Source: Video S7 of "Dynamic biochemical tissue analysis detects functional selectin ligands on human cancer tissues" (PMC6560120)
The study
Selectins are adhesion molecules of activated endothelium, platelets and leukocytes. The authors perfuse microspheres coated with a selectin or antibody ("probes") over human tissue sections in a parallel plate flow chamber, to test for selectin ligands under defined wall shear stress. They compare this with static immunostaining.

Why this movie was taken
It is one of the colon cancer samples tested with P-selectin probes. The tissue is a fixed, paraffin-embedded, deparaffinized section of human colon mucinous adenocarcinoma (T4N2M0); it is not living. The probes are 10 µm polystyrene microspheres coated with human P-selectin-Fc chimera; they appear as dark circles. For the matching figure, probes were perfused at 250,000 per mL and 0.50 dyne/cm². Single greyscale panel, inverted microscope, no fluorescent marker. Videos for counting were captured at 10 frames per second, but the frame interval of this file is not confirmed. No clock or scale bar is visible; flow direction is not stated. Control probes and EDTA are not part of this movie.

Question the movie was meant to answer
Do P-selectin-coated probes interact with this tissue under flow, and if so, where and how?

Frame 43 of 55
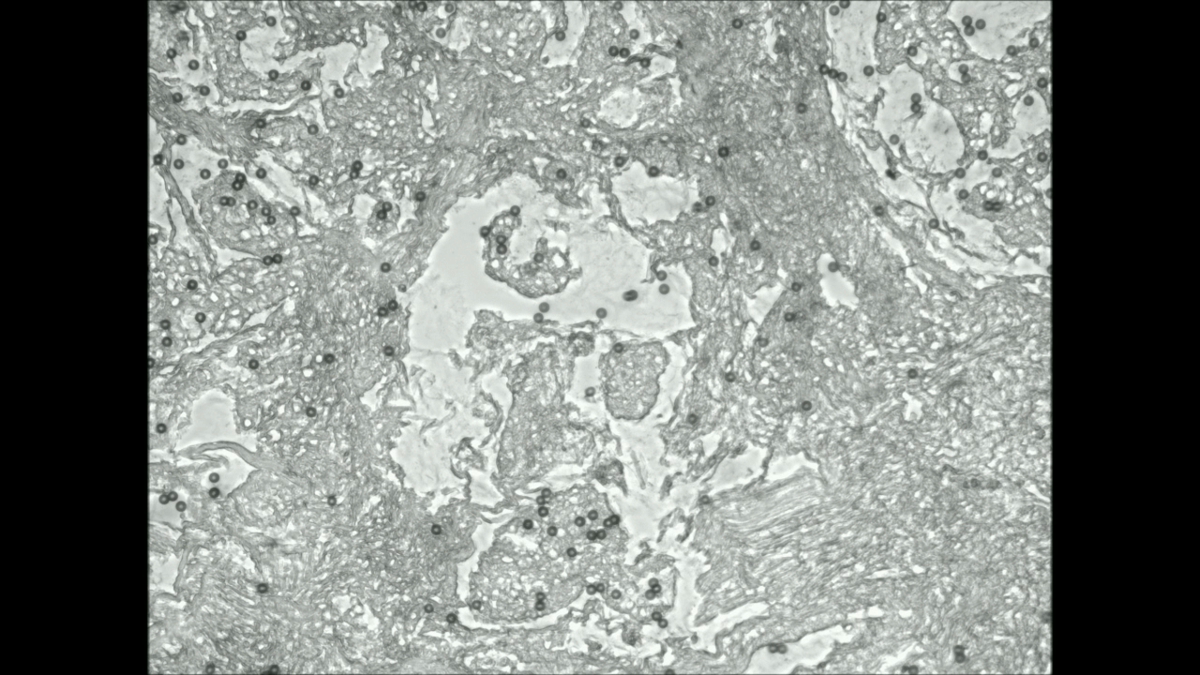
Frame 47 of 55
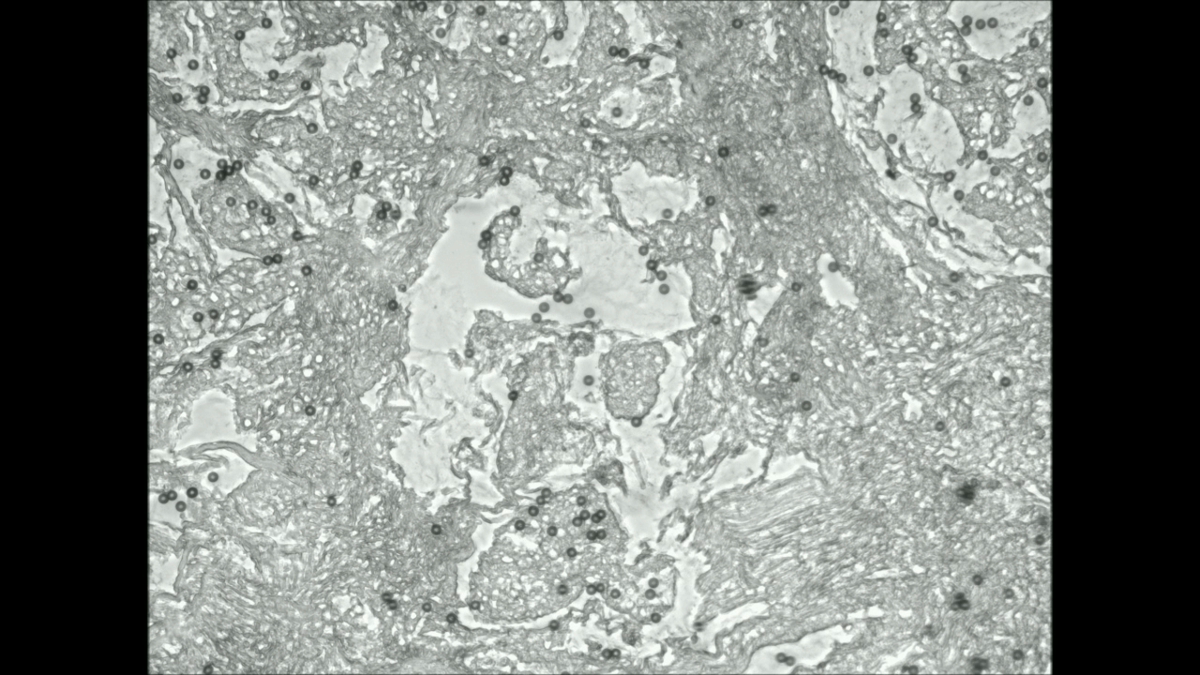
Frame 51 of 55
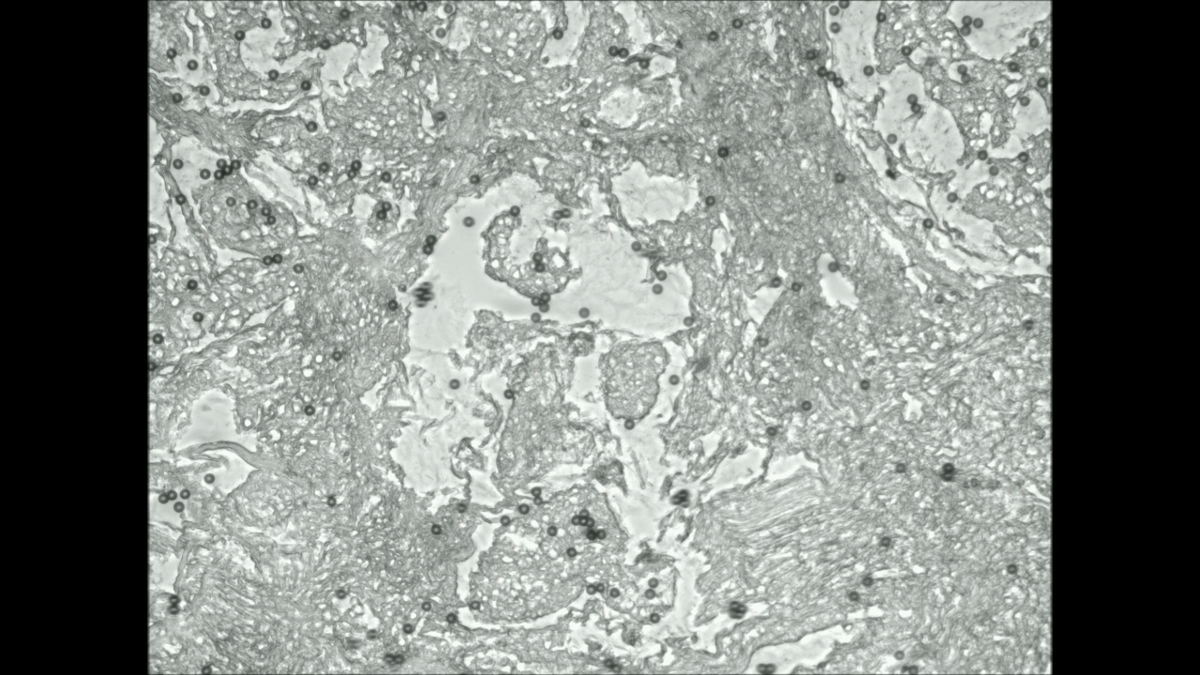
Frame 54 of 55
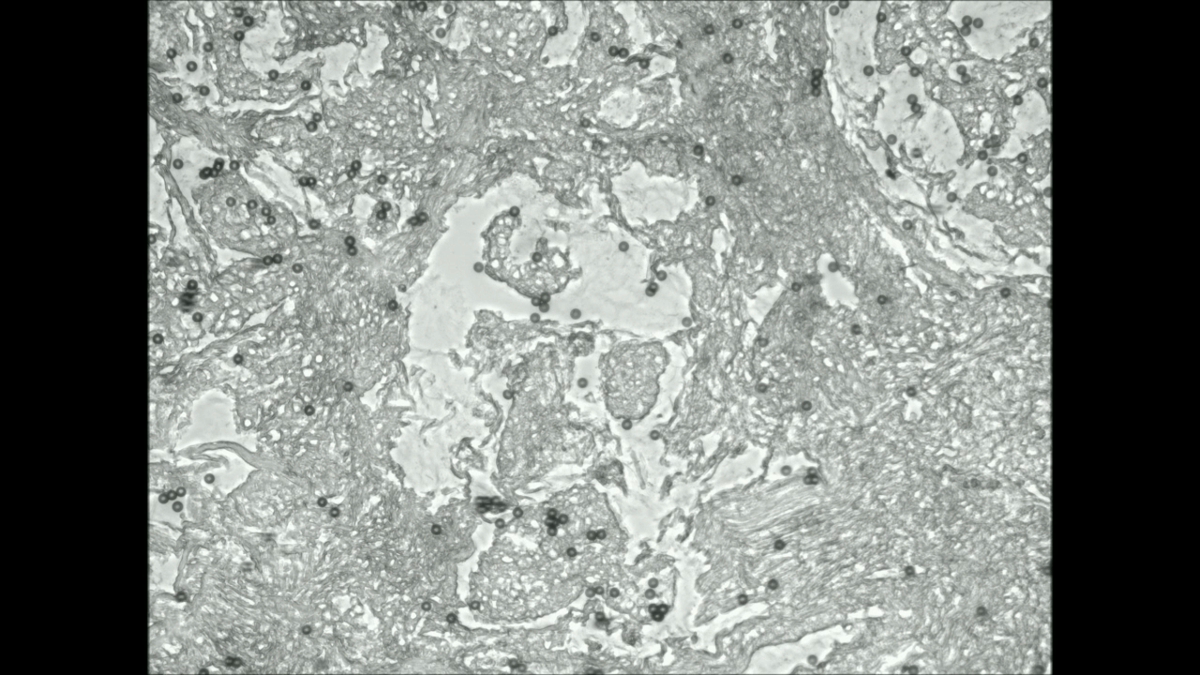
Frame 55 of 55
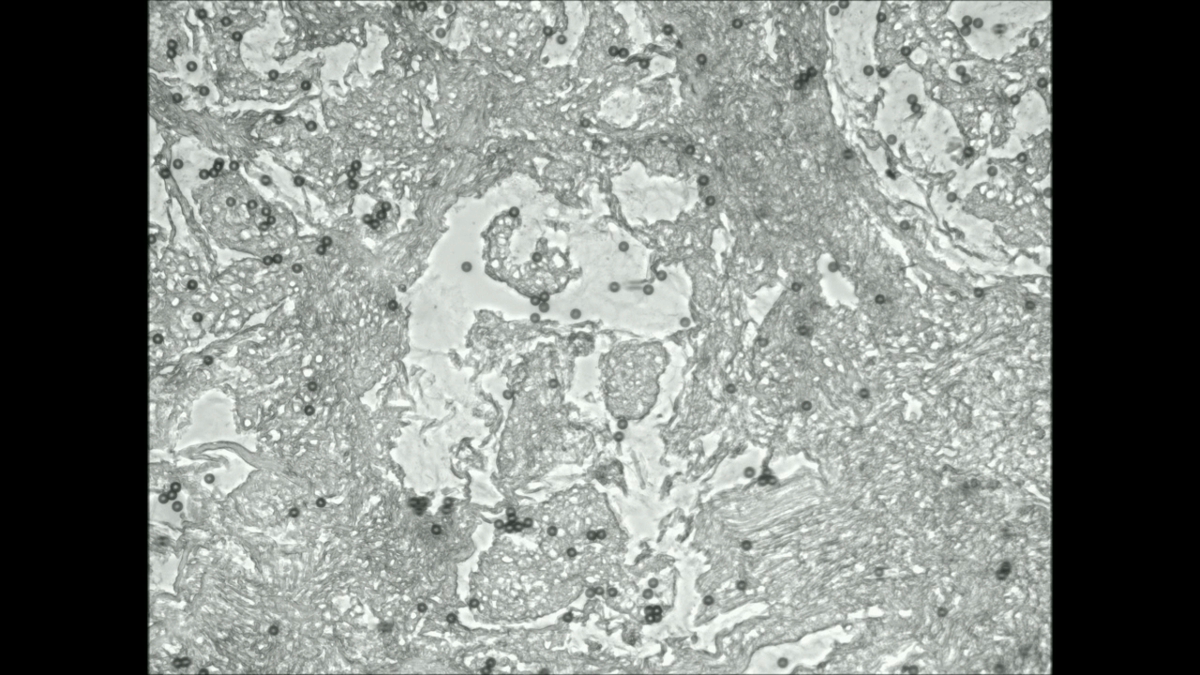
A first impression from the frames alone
A passing clump may weaken a long-held contact: the probe under it starts to creep instead of detaching. Seen: this probe slips a little in the first ten frames, then keeps one place until about frame 48, when the defocused clump lies directly over the pair. By frames 50-51 it has shifted about half a diameter, and by frame 54 over one diameter, while its upper partner stays put. A newcomer then reaches it (54), and one of the two is well downstream at frame 55. Note 12 said the clump passed without dislodging held probes. That holds for immediate release, but the creep begins just afterwards. Inference: brief added drag or a light touch may have broken some of several bonds, leaving a contact too weak to resist steady flow. If so, adhesion depends on loading history, and clumps can cause delayed losses that look spontaneous. There is one clear example, so coincidence is possible.

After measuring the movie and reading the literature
Passing bead clumps may nudge stuck beads
One bead stuck to cancer tissue began to slip just as a clump of beads swept over it; chance restart explains this case best, but in one of two other films clumps did make slips about 1.4 times as likely, at once and with no lasting weakening.

Tests needed first. Repeating with clump-free suspensions, measuring clump height and seeing bonds cannot be done from these files, so cause is untested. The delayed-weakening test came out against the claim in S7 and S1.

Selectin bonds are short-lived, so a held probe is expected to pause, creep and pause. Did a passing clump cause one restart?

The motion is real, in one probe. After about 35 static frames it was 1.6 px downstream at frame 49 and 12.8 px by frame 54, while its partner and the stage stayed still. The clump covered it at frame 48, moving about 80 px per frame without slowing. Creep began with the passage, not after a delay, and the probe seen far downstream at the end was most likely the newcomer.

In this film such restarts are common: 44 of 116 long holds ended in a downstream step, 2 of the 44 near a large mover (1 of 24 after the focus change). The same clump crossed two other held probes that did not move. Large passers gave 2 prompt slips in 17 passes against 0.9 expected, and 1 delayed in 14 against 2.1. Chance is enough here, but the film is too small to exclude a modest effect.

Video S1 gives more power and partly supports the reader. Large movers passing within 16 px were followed by 94 prompt slips in 617 passes, against 67.7 expected from the same probes. The excess is confined to near passes and to the moment of passage, and the slips are downstream. Single probes had no effect (398 of 3,605, ratio 1.02). Most probes slipped without being lost, but that was equally true beside single passers. Delayed slipping did not rise (126 of 520 against 126.5).

Results against a general effect: Video S4 gave 1 prompt slip in 21 against 1.9, and the very largest S1 clumps within 10 px gave 6 in 43 against 5.0. Against dismissing delay outright, S4 gave 9 delayed in 19 against 5.1, uncorrected, not repeated in S1.

The paper reports stepwise rolling with pauses; its stills of this tissue show no motion, and no passage found mentions clumps. Simulated selectin microspheres behave the same way without passers.

For this event I put ordinary restart at 55%, a prompt nudge at 40% and lasting weakening at 5%. What may be new is narrow: in one film of three, large passers promptly nudge held probes. High-frame-rate tracking with filtered and deliberately clumped suspensions would decide it.

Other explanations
1. Prompt nudge by the clump (contact or added drag), about 40% for this event. For: S1, large movers passing within 16 px laterally: 94/617 prompt slips, 67.7 expected within the same probes (ratio 1.39, P < 0.001); 84 of the 86 still-tracked slips are downstream; only at 0-8 px (48/311, 1.44) and 8-16 px (47/309, 1.35), not at 16-28 (0.70) or 28-45 px (0.82); time-locked (ratio 0.77-0.99 at shifts of -6, -4, 2, 4 and 6 frames). Single passers: 398/3605, ratio 1.02. 86 of 94 slipping probes were still tracked, so creep rather than loss is usual, but singles give the same share (368/398). Against: S4 1/21 against 1.9; S7 2/17 against 0.9, not significant; the largest S1 clumps alone within 10 px 6/43 against 5.0 (P = 0.39), within 16 px 12/68 against 7.2 (P = 0.05). If the S1 ratio applied here, only about 0.39/1.39 = 28% of post-clump slips would be caused by the clump (inference); I go higher for the tight timing. 2. Lasting bond weakening with delayed loss, about 5%. Against: S1 126/520 delayed against 126.5; S7 1/14 against 2.1. For: S4 8/13 against 4.3 within 10 px (P = 0.008) and 9/19 against 5.1 within 16 px (P = 0.02), uncorrected, few events, not seen with the straddle test in the same film (3/8 against 3.1). 3. Drift, focus or overlay artefact, below 1%: drift at most 0.04 px, partner still, probe clear in 49-53. 4. Flow change: none seen; small movers 37.0 px per frame in frames 44-49 and 36.6 in 50-55.

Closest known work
Nearest opened: PMC6560120 (source), same probes, stepwise rolling with pauses; does not relate restarts to passers. PMC2787012 (passages opened): simulated microspheres with P-selectin/PSGL-1 stop-and-go, usually held by one loaded bond, loading history discussed; same behaviour, no passing clumps. PMC5345883 (passages opened): L-selectin probes on colon cancer tissue, force-dependent rolling; no passer effect in passages returned. PMC5663538 (searched inside): rolling persistence; no collision passage returned. PMC5081513 (abstract only): prior cyclic force strengthens bonds, the opposite sign. Five searches on collisions, neighbours and dislodging and one on adherent thrombus gave no close match. Left as new: the prompt, size-dependent nudge in S1 only.

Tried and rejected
My earlier draft called the causal reading unsupported; a fairer clump-trajectory test raised the prompt nudge. First S7 table (4 of 7 large passes, P = 0.003): rejected, duplicate detections and mixed mobile and immobile probes; P = 0.2 within probes. Any-passer effect within 7 px in S1 and S4, 1.6-1.7 fold: probably the probe's own step linked as the passer; gone for singles in checks. Straddle test: S1 direct large passes 27/221 against 18.4, P = 0.028; it excludes the index event. S1 future-pass control for any passer was itself high there (317 against 270.7, P = 0.001), a warning of residual confounding, though the large-mover controls were null (41/470 against 39.3). Many tests were run without correction; passes are not fully independent, since one clump crosses several probes (103 paths in S1). Large means blob area over 280 px2, so pairs and blurred movers are included. A check returned nothing.

